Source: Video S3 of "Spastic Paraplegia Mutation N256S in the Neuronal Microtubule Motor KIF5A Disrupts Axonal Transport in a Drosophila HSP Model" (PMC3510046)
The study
This human disease is caused by mutations in KIF5A, the heavy chain of the microtubule motor kinesin-1. The authors express the fly counterpart, Kinesin heavy chain (Khc), in flies that keep their own khc gene. They use wild-type Khc, Khc with the disease-associated change N262S, or both together, and study movement, axonal transport and synapses.

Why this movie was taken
It is one of three larval locomotion movies, one for each form of expression. This one shows a 4-day-old third-instar (L3) larva with wild-type Khc overexpressed in motoneurons (D42-Gal4 driver), at 25°C. A single larva was placed on a thin slice of apple juice agar and filmed through a stereomicroscope camera. It is one colour view with no fluorescent marker, so colours report nothing molecular. Locomotion was recorded at 30 frames per second and the movie is shown at 30 fps; many frames in the file are repeats. No clock or scale bar is visible in the frames supplied.

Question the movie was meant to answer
How does a larva with extra wild-type Khc in its motoneurons move, and how do the different parts of its body take part?

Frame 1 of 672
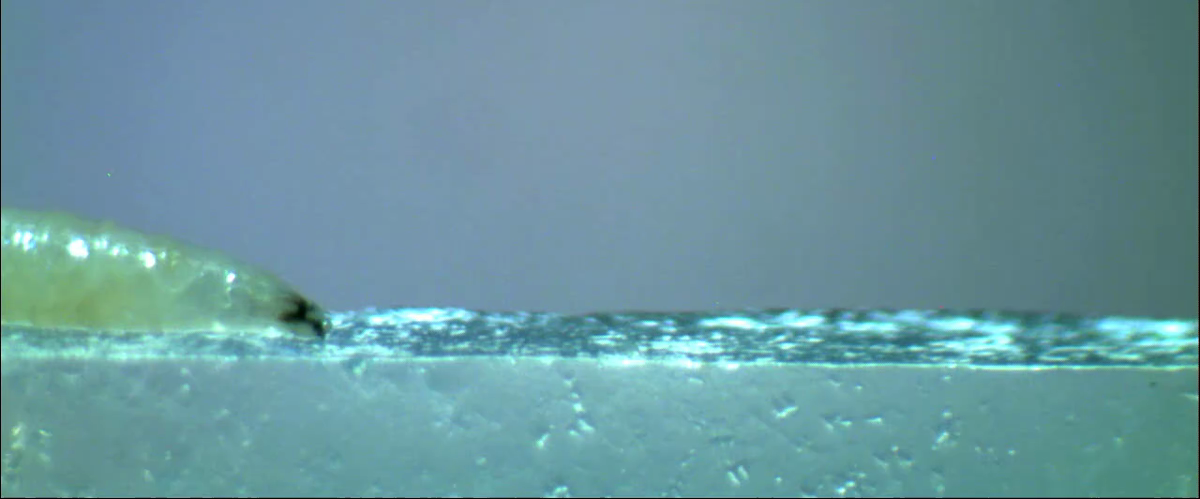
A third-instar Drosophila larva crawls on a body wall that works as a fluid-filled tube: segmental muscles squeeze it, and the incompressible hemolymph passes the force along. In forward crawling, known from other work, motoneurons in the ventral nerve cord fire segment by segment from tail to head; each contracting segment lifts and is carried forward, while the head extends and the mouth hooks grip the substrate. Motoneuron axons reach body-wall muscles over long distances, longest for the posterior segments, so their synapses depend on kinesin-1 carrying cargo out from the cell bodies. Here the motoneurons make extra wild-type Khc on top of their own, and the movie asks whether every region, tail included, still joins the wave.

Only the anterior body is in view. The head tapers to the agar, and the dark, sclerotized mouthparts sit at its tip, against the surface and apparently positioned to grip it. The visible ventral side lies along the agar and the back slopes smoothly, with no obvious raised or bunched segment in this part. The larva could be between waves or have one running farther back; a single frame cannot separate these, and the tail's posture is still unknown.

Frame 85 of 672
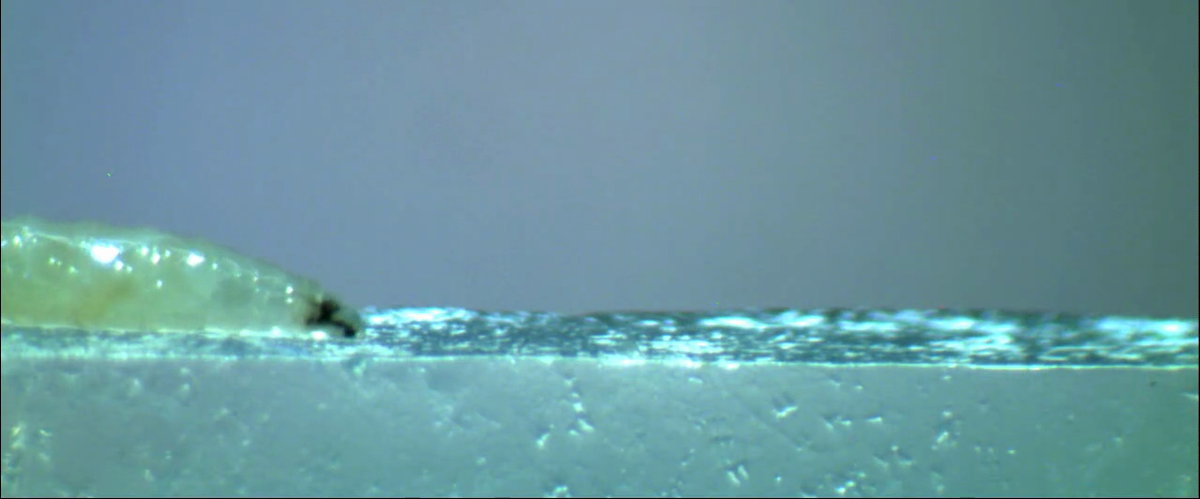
The larva completes what looks like the front end of a forward stride: the anterior segments first close up behind a planted head, then the head reaches forward. For roughly the first half of the interval the mouth hooks hold nearly the same spot on the agar while the cuticle behind them slides forward and the back of the anterior segments becomes rounder and steeper toward the head. This fits a contraction arriving from behind, with hemolymph swelling the shortened front. The hooks probably act as the anchor.

The head then lets go. Its soft tip first bulges ahead of the still-lagging, partly obscured hooks, and by the current frame hooks and tip have moved forward together and the hooks are again low against the agar, while the front is drawn out longer. Hydrostatic pressure from the contracting segments probably drives this extension. The anterior motor circuit and neuromuscular synapses therefore work with extra wild-type Khc; the tail remains out of view.

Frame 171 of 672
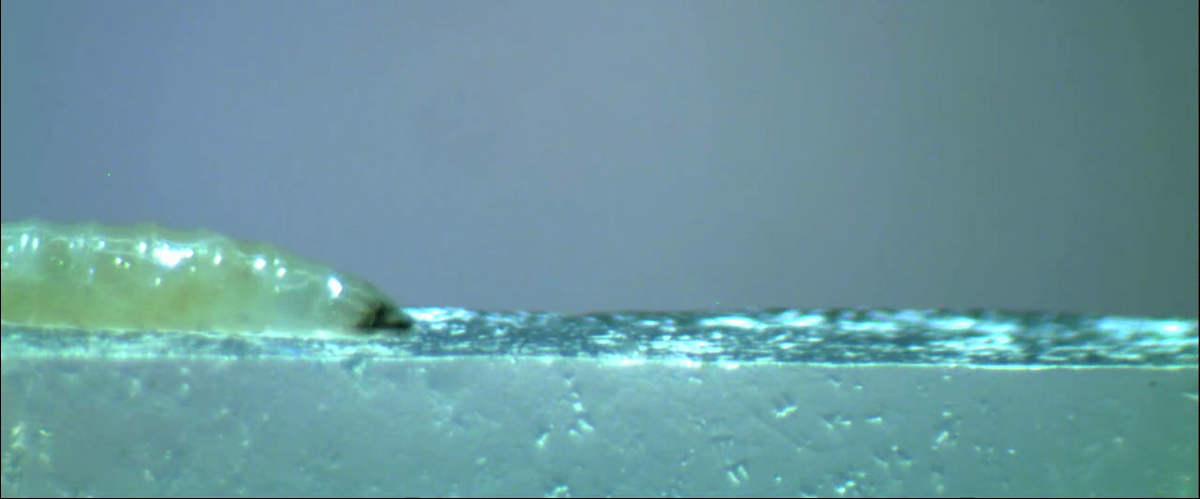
The larva almost stops its trunk while its head keeps stepping. For the first half second the most anterior segments finish closing up behind planted hooks, the slow end of the last wave. The soft tip then bulges past the lagging hooks, and the hooks shoot forward nearly level with the agar and swing down onto it. They stay close to that spot for more than half of the interval, and for about 2 s the trunk in view is still; only the region just behind the head creeps forward. The tip then bulges again, and by the current frame the hooks are thrust forward once more, apparently not yet swung down. Each step is short, about a third of the body's height.

The order, with the tip ahead of the hooks, fits hemolymph pressure inflating the head before protractor muscles drive out the hook skeleton. No wave crosses the visible trunk between these two strokes, so the head can step without one; the larva is probably probing or re-gripping before it commits to a stride, though that is a guess. The head's motor rhythm runs with extra wild-type Khc; why the trunk pauses, and what the tail does, cannot be seen.

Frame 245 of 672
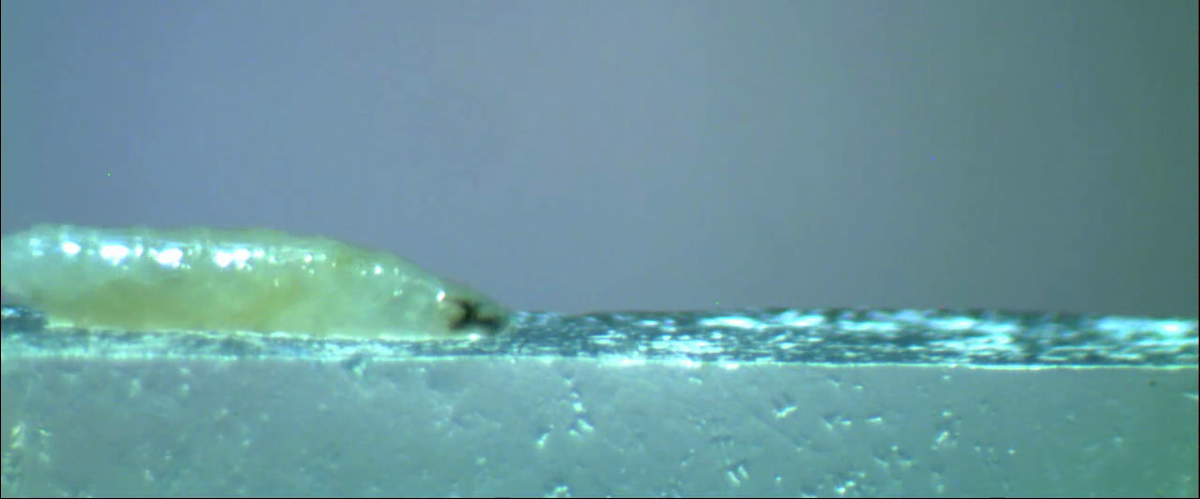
The larva ends its pause: a wave runs forward through the trunk, the head takes a longer step, and the rear body begins to come into view. The hooks first swing down, completing the step left unfinished in the last note, and hold almost the same spot for about 70% of the interval. Meanwhile the cuticle at the rear edge of view moves forward and stops, then the cuticle ahead of it does the same, until the front rounds and shortens against the anchored head. This wave crosses the visible trunk in a little over a second, roughly three times as fast as the one at the start of the movie. Release is quicker: the head tip swells past the blurred hooks, then head and hooks advance, already about twice as far as in either earlier step, and the front lengthens.

As the head extends, the underside at the rear edge of view stands clear of the agar, though it lay flat shortly before. In other larval studies head and tail move together as a stride begins (PMC9199175), so posterior muscles may be carrying the rear into the next wave. The tail tip is not clearly visible, so a sustained abnormal posture cannot be excluded.

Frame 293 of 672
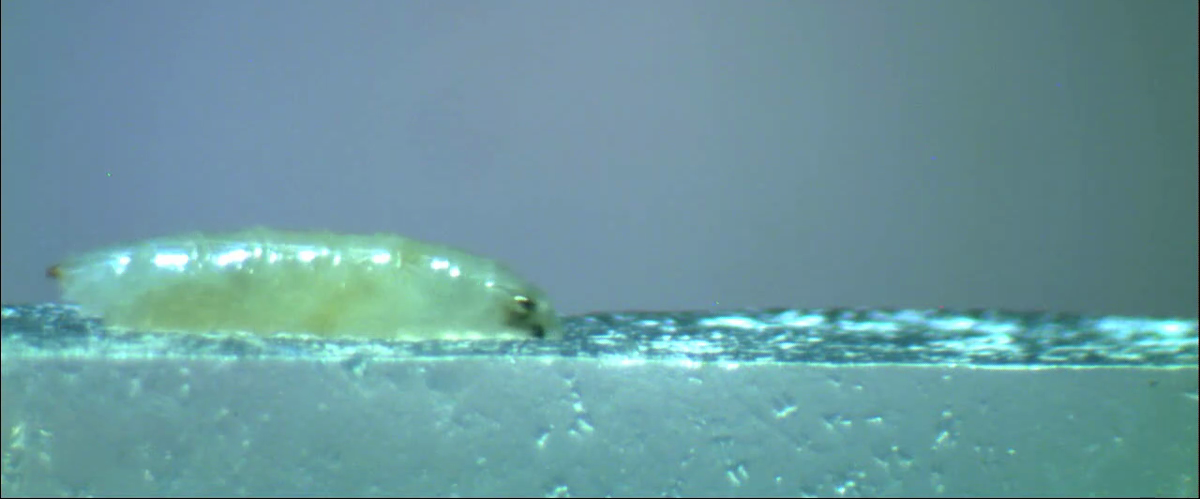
The larva sends a contraction wave along nearly its whole body, and the tail takes part. The hooks finish their forward thrust, swing down onto the agar and hold almost the same spot for most of the interval; the completed step covers about a fifth of body length, more than three times each early step, so the larva has moved into full strides. Meanwhile the high point of the back travels from the rear third toward the head, leaving a flatter rear and a rounder, steeper front. This moving hump probably marks segments shortened in sequence by their motoneurons, with displaced hemolymph adding to the swelling.

The tail, recognizable by its dark posterior spiracles, rests low and almost still as the hump reaches mid-body. It then creeps forward and, as the wave nears the front, lifts its underside, while the hook tips are still down and the soft head begins to bulge past them. The next stride therefore probably starts behind as this one ends in front. Because the tail comes down between lifts, the earlier concern about a sustained abnormal posture weakens: with extra wild-type Khc, even the posterior segments, served by the longest axons, move with the wave.

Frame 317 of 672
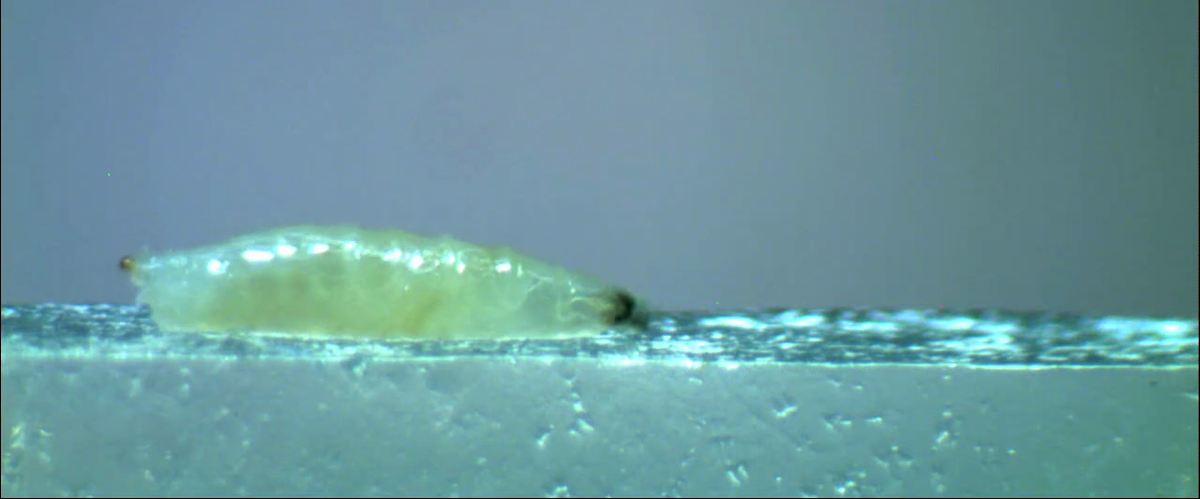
The larva carries head and tail forward together, then sets the tail down as the next wave begins at the rear. Over roughly the first two-thirds of the interval the raised tail and head advance by similar amounts, as in the visceral-piston phase described in other larval studies, in which the gut moves ahead of the body-wall wave. The tail then nearly stops and its underside drops to the agar, while the rear hump becomes steeper and its crest shifts toward mid-body, probably a new contraction leaving the tail segments.

The head extends in two strokes: the hooks thrust forward and tilt down, draw back behind a bulging soft tip, then thrust farther without clearly swinging down. This second stroke, perhaps a re-grip, shows again that head strokes can outnumber waves. Pale branching tubes, probably tracheae, show through the lengthened front. With extra wild-type Khc, the tail both lifts and lowers in time with the stride.

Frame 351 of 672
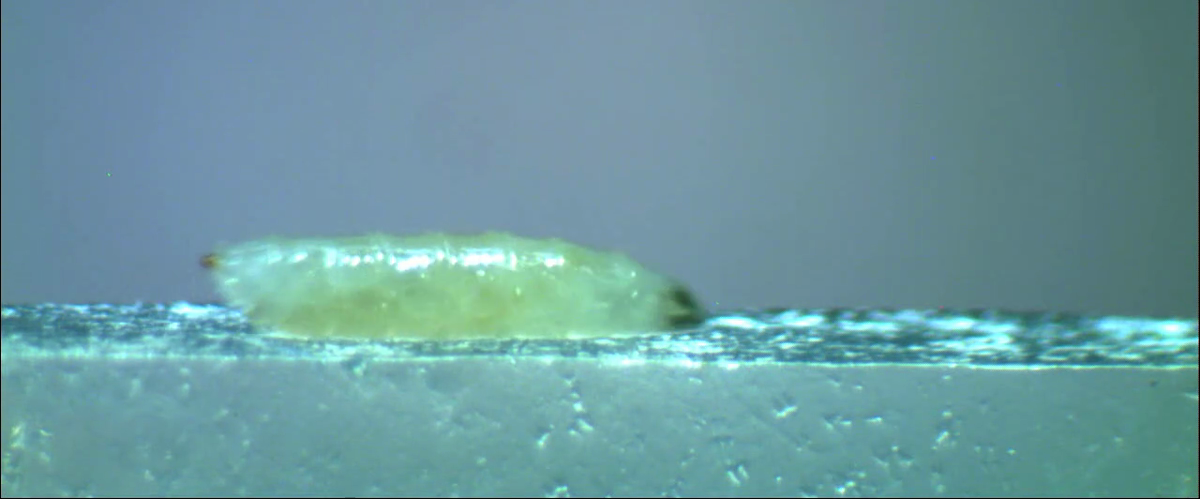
The larva sends the wave seen leaving the tail all the way to the front, then begins another stride at both ends. The hooks first complete their second thrust by swinging down, and they hold almost the same spot while the hump passes from the rear third to the front. Behind them the anterior segments shorten: the front becomes steep and the branching tubes, probably tracheae, bunch up and fade from view. This later foothold appears to anchor the wave, so the earlier stroke was probably a preliminary grip, and in steady crawling each wave may have one holding foothold even when the head makes extra strokes.

The tail rests during the early wave, then starts forward before the hooks release. Its underside rises as the soft head swells past the hooks, and both ends then advance quickly, the head more than the tail. The hooks are not clearly replanted. This repeats the earlier tail–head sequence, so with extra wild-type Khc the posterior segments rejoin the cycle. Known from other work, this piston-like phase moves the gut ahead of the next body-wall wave.

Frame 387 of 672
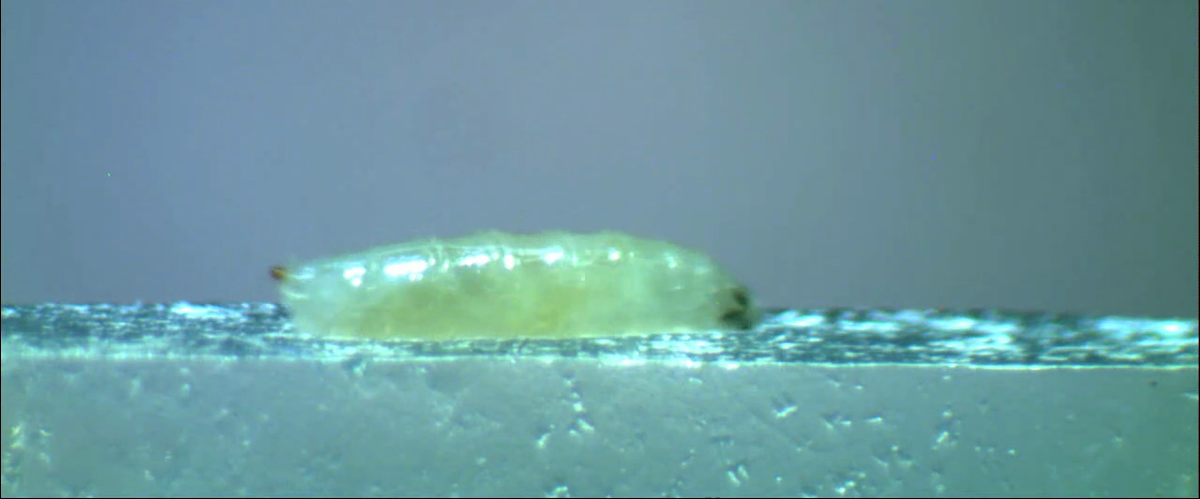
The larva runs another wave from rear to front against a planted head, and at the end the tail is pulled into the next stride. The head again extends in more than one stroke: the soft tip swells past lagging hooks, then the hooks thrust out and swing down. This repeat makes the preliminary stroke look like a regular part of the step, probably sensing or re-gripping, though its function is a guess.

Meanwhile the tail slows and its raised underside settles. With hook tips and tail nearly still, the hump crosses from the rear third through mid-body, leaving a flatter back behind it. As it nears the front, the anterior segments shorten and steepen and the looping pale tubes, probably tracheae, fade from view.

The tail does not wait for the head to let go. Its spiracles creep forward and gather speed over about 0.4 s while the underside beneath them stays planted, so the rear wall becomes upright; only at the end does the underside begin to follow, as the head tip bulges past the hooks. With extra wild-type Khc, posterior segments thus keep their place in successive strides.

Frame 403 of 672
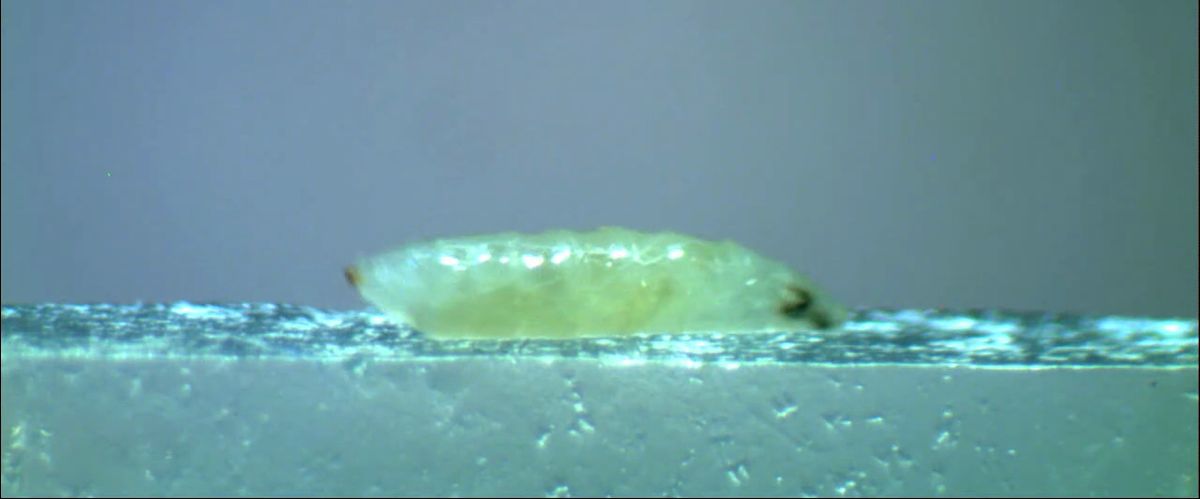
The larva enters the piston-like phase of a new stride: tail and head advance together by similar distances in about half a second. The tail, already moving, keeps advancing while its underside peels progressively off the agar, leaving the mid-trunk as the main ground contact. Lift thus follows the first forward pull, probably because posterior muscles shorten and hoist the tail segments. The spiracles dip slightly at the end, but the underside is still clear.

At the front, the soft tip first swells past nearly stationary hooks. Head and hooks then shoot forward fast enough to blur, and the hooks swing down and draw back slightly against the agar. This may be a grip or only the preliminary stroke seen before. The front lengthens and the looping tubes, probably tracheae, reappear, as expected when anterior muscles relax and hemolymph extends them.

With extra wild-type Khc, both ends remain coordinated; no new mid-body wave is clear yet.

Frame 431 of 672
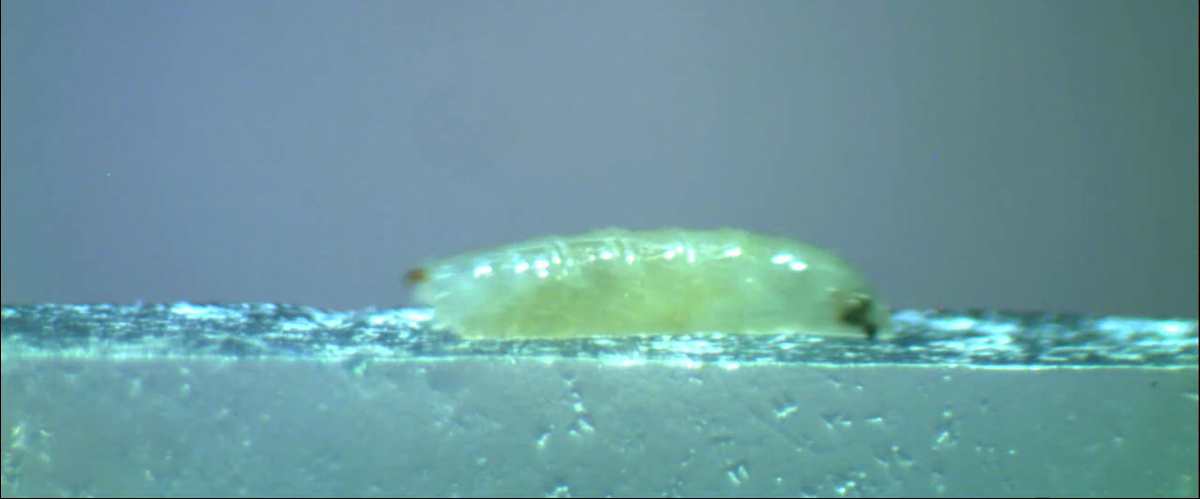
The larva runs a complete visible wave from rear to front in under a second, and its tail joins the next stride just as the wave arrives. The hooks first thrust farther out, nearly level, then swing down onto the agar, so the stroke at the end of the last note was only preliminary. Meanwhile the tail drops: its spiracles sink by a further sixth or so of body height, to their lowest point so far, as the back steepens just ahead of them. Its underside then settles and the spiracles climb back, probably giving the posterior segments a hold while contraction moves away from them.

With hooks and tail nearly still, the hump travels from the rear third past mid-body, leaving a long, flat slope behind it. The tail creeps forward late in this passage, then jumps ahead as the front shortens and steepens and the soft head swells past hook tips still close to their foothold. Its underside is only beginning to clear the agar, again suggesting that pull precedes full lift. With extra wild-type Khc, the posterior segments repeat their lowering, rest and advance in the same order as in earlier strides, so their motor output remains well timed.

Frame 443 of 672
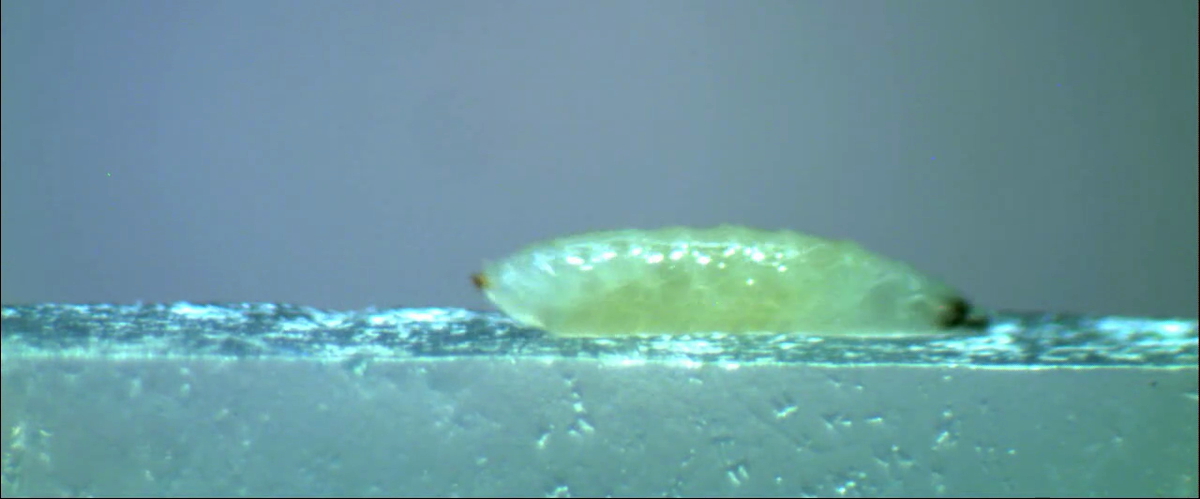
The larva unlocks its head and goes through the piston-like phase again, with both ends advancing in about 0.4 s. The hooks first come off the agar and fold up inside the head while the soft tip swells past them. The hook skeleton then shoots out fast enough to blur, and it ends nearly level with the surface, not yet swung down. Inflation before thrust again fits hemolymph pressure followed by protractor muscles.

The tail advances more evenly, already moving as the hooks release, so its pull probably doesn't wait for a new foothold. Its underside peels farther off the agar while the spiracles stay at about the same height. The posterior segments therefore seem to shorten and taper rather than simply hoist the whole tail.

The mid-trunk remains the ground contact and probably resists slipping. The head gains more ground than the tail, so the front lengthens and the looping tubes, probably tracheae, begin to show. With extra wild-type Khc, head and tail remain coordinated; no new wave is clear yet.

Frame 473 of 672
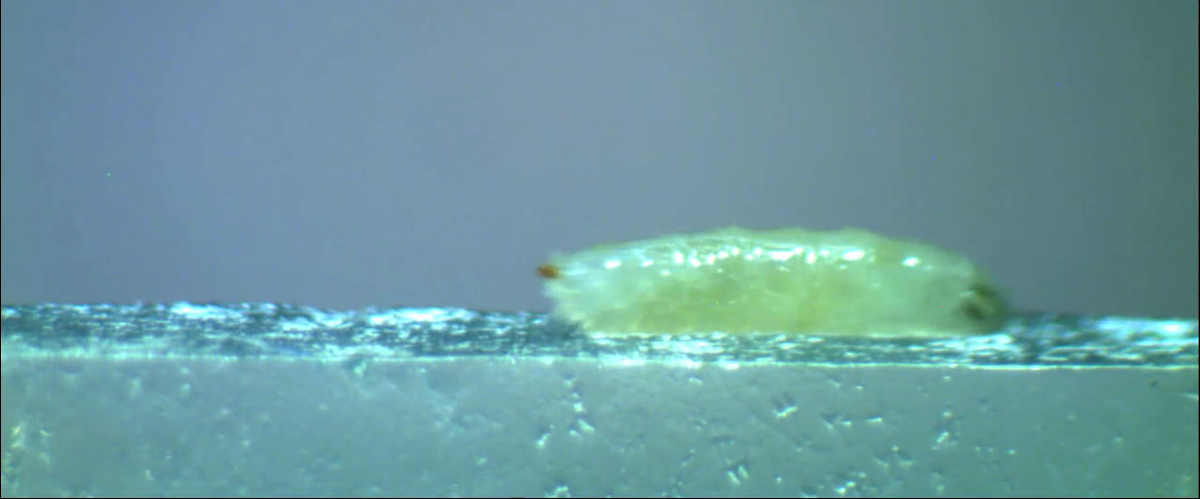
The larva runs the next wave from rear to front in under a second, and the tail joins the following stride as it arrives. The hooks finish their thrust by swinging down and hold nearly the same spot. The spiracles first dip by nearly a tenth of body height as the back steepens ahead of them, while the underside comes down onto the agar. They then climb back by about a sixth of body height through the rest of the interval. Contraction probably tapers and lowers the posterior segments, and relaxation with returning hemolymph fills them out again.

With both ends held, the hump passes from the rear half through mid-body, leaving a flatter slope behind, then quickly reaches the front, which shortens and becomes blunt. The tail creeps first, then jumps ahead as the soft head swells past the hooks, which now look folded back inside. Its underside is only starting to clear the agar, so pull again precedes full lift. With extra wild-type Khc, the long-axon posterior segments keep their timing, and the rise of the tail only undoes the dip before it.

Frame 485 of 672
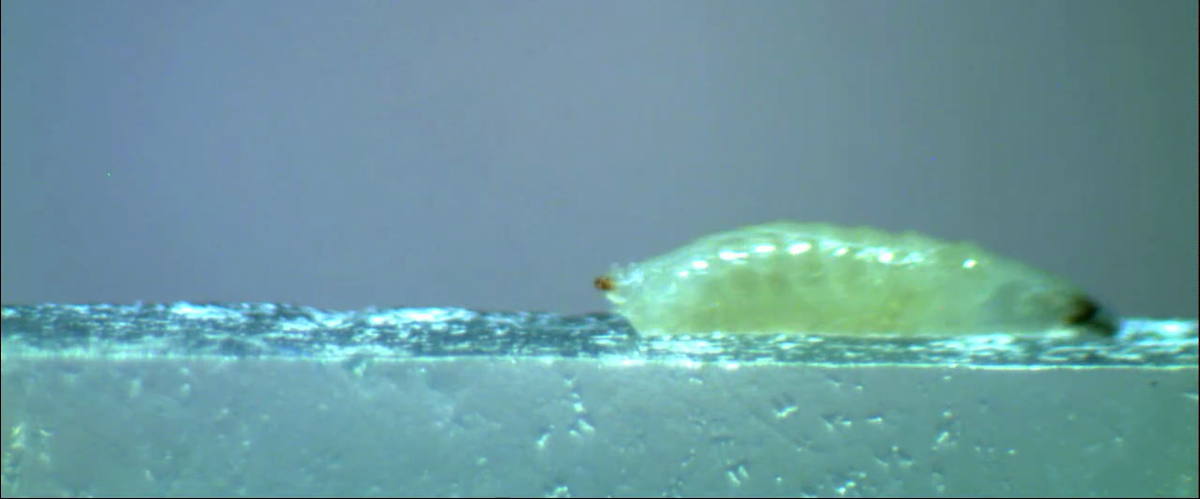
The larva goes through the piston-like phase in about 0.4 s and ends it by anchoring its head as a new wave seems to start behind. The tail advances most at first, with its underside peeling farther off the agar. It then slows, the spiracles sink slightly and the underside begins to settle. Meanwhile the back steepens just ahead of the tail and its crest moves into the rear third, probably because posterior segments are contracting again and pushing hemolymph forward.

The head again uses two strokes. The hook skeleton shoots forward first, then hardly advances while the soft tip swells past it, and finally thrusts out with the hooks angled down onto the agar. This repeat strengthens the idea that the first stroke is a regular, preliminary part of the step. The head gains more ground than the tail, so the front lengthens and tapers as its muscles presumably relax.

With extra wild-type Khc, tail slowing again coincides with head planting, so both ends stay coordinated.

